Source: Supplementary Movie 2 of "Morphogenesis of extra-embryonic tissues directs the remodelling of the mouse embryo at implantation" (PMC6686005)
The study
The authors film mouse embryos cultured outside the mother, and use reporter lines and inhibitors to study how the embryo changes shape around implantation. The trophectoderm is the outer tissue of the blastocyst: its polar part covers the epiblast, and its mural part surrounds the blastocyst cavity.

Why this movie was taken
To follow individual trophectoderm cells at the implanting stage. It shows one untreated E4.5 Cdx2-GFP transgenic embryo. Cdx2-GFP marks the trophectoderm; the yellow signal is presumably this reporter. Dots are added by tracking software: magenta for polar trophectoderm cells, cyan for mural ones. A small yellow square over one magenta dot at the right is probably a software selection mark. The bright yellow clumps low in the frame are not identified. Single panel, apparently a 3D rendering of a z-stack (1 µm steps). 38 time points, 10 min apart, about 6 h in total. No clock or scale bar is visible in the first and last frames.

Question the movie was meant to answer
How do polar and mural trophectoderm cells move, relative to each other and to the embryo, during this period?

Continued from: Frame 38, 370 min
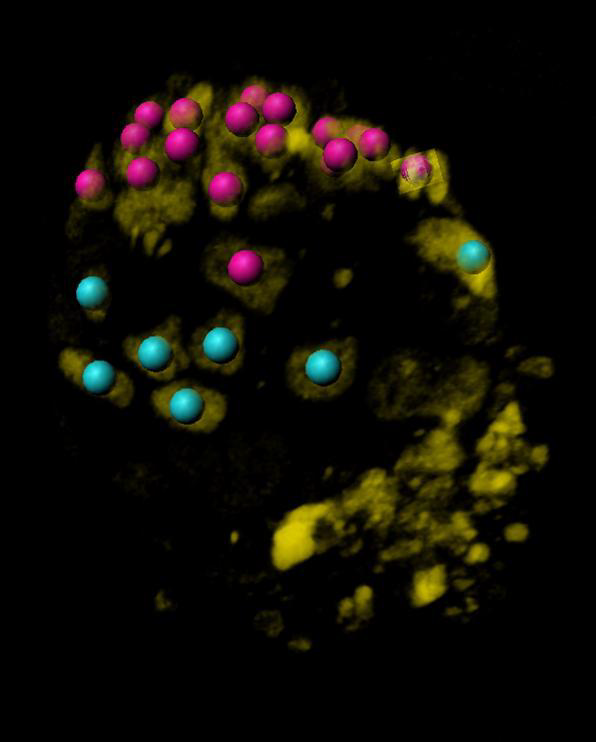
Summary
The trophectoderm works as one epithelial shell with two regions: a crowded polar cap over the presumed epiblast, and a mural wall stretched around the cavity. From other work, epiblast FGF keeps polar cells cycling and Cdx2-positive, while mural cells become endoreduplicating giants. The small, bright polar nuclei and the larger, fainter mural ones fit this from 0 min.

Polar cells divide: probably at 20–40 min, leaving one daughter on the cavity side of the cap; at 50–60 min, when the marked cell at the dense-flank border disperses its reporter and yields two marked daughters; and probably by 110–120 min. Mural cells also cycle: probably at 50–60 min, then clearly at 110–130 and 160–190 min, when Cdx2-GFP dispersed and two compact nuclei formed. Two dense-flank mural nuclei lose their reporter abruptly at 260 min and a compact nucleus appears at 310 min; mitosis is likely, but its daughters are uncertain. Meanwhile the embryo turned repeatedly, mainly after 150 min, by about 25° in the plane of view in all, probably with some roll. The cap narrowed by about 7% between 210 and 250 min.

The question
Partly answered. Polar and mural cells stay in separate groups, and no tracked polar cell visibly enters the mural wall: compare both borders at 0, 60, 170, 250 and 370 min. The best single test is the border daughter of the marked polar division: born against the mural group by 60 min, it stays capward of the tracked mural nuclei to 370 min instead of spilling over. Most displacement relative to the field is shared rotation, clearest at 190–210 and 320–330 min. Relative to each other, cells only shuffle locally, as when border gaps open and close (20–80 min) or mural daughters separate (60–100 min). This fits a polar-to-mural flow that has stopped. The cavity-side polar daughter is a possible exception: it lies apart from the cap from 40 min to the end, but its depth is unclear. Lost dots, rotation and a single embryo leave slow mural movement toward the cap unresolved.

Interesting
1. Mural cells divide, including one well away from the cap (160–190 min). Residual FGF signalling or a delayed switch to endoreduplication could allow this; in other work, mural cells begin arresting mitosis by E4.5 in the uterus, but their giant-cell differentiation did not progress in culture (PMC9425295). I am confident of at least two divisions, not of the cause. Track H2B and FUCCI reporters with and without FGF-receptor inhibition, and stain for phospho-ERK.

2. Two polar divisions place a daughter at the edge of polar territory, with different outcomes. The border daughter stays next to polar cells, whereas the cavity-side one never visibly rejoins the cap and sits between polar and mural nuclei, where it could turn mural. Its separation is clear in projection; its origin is probable, its fate unknown. Add a membrane marker, view the stack from the side, and follow Cdx2 and DNA content in both.

3. The faint mural pair farthest from the cap almost vanishes between 170 and 370 min, while the cap loses roughly a fifth of its signal. Mural cells could be losing Cdx2 as they differentiate, but every region dims, most sharply in the first 50 min, so bleaching or depth may explain much of it. My confidence is low. Normalise Cdx2-GFP to a constitutive nuclear marker, and compare Cdx2 staining in embryos fixed without imaging.

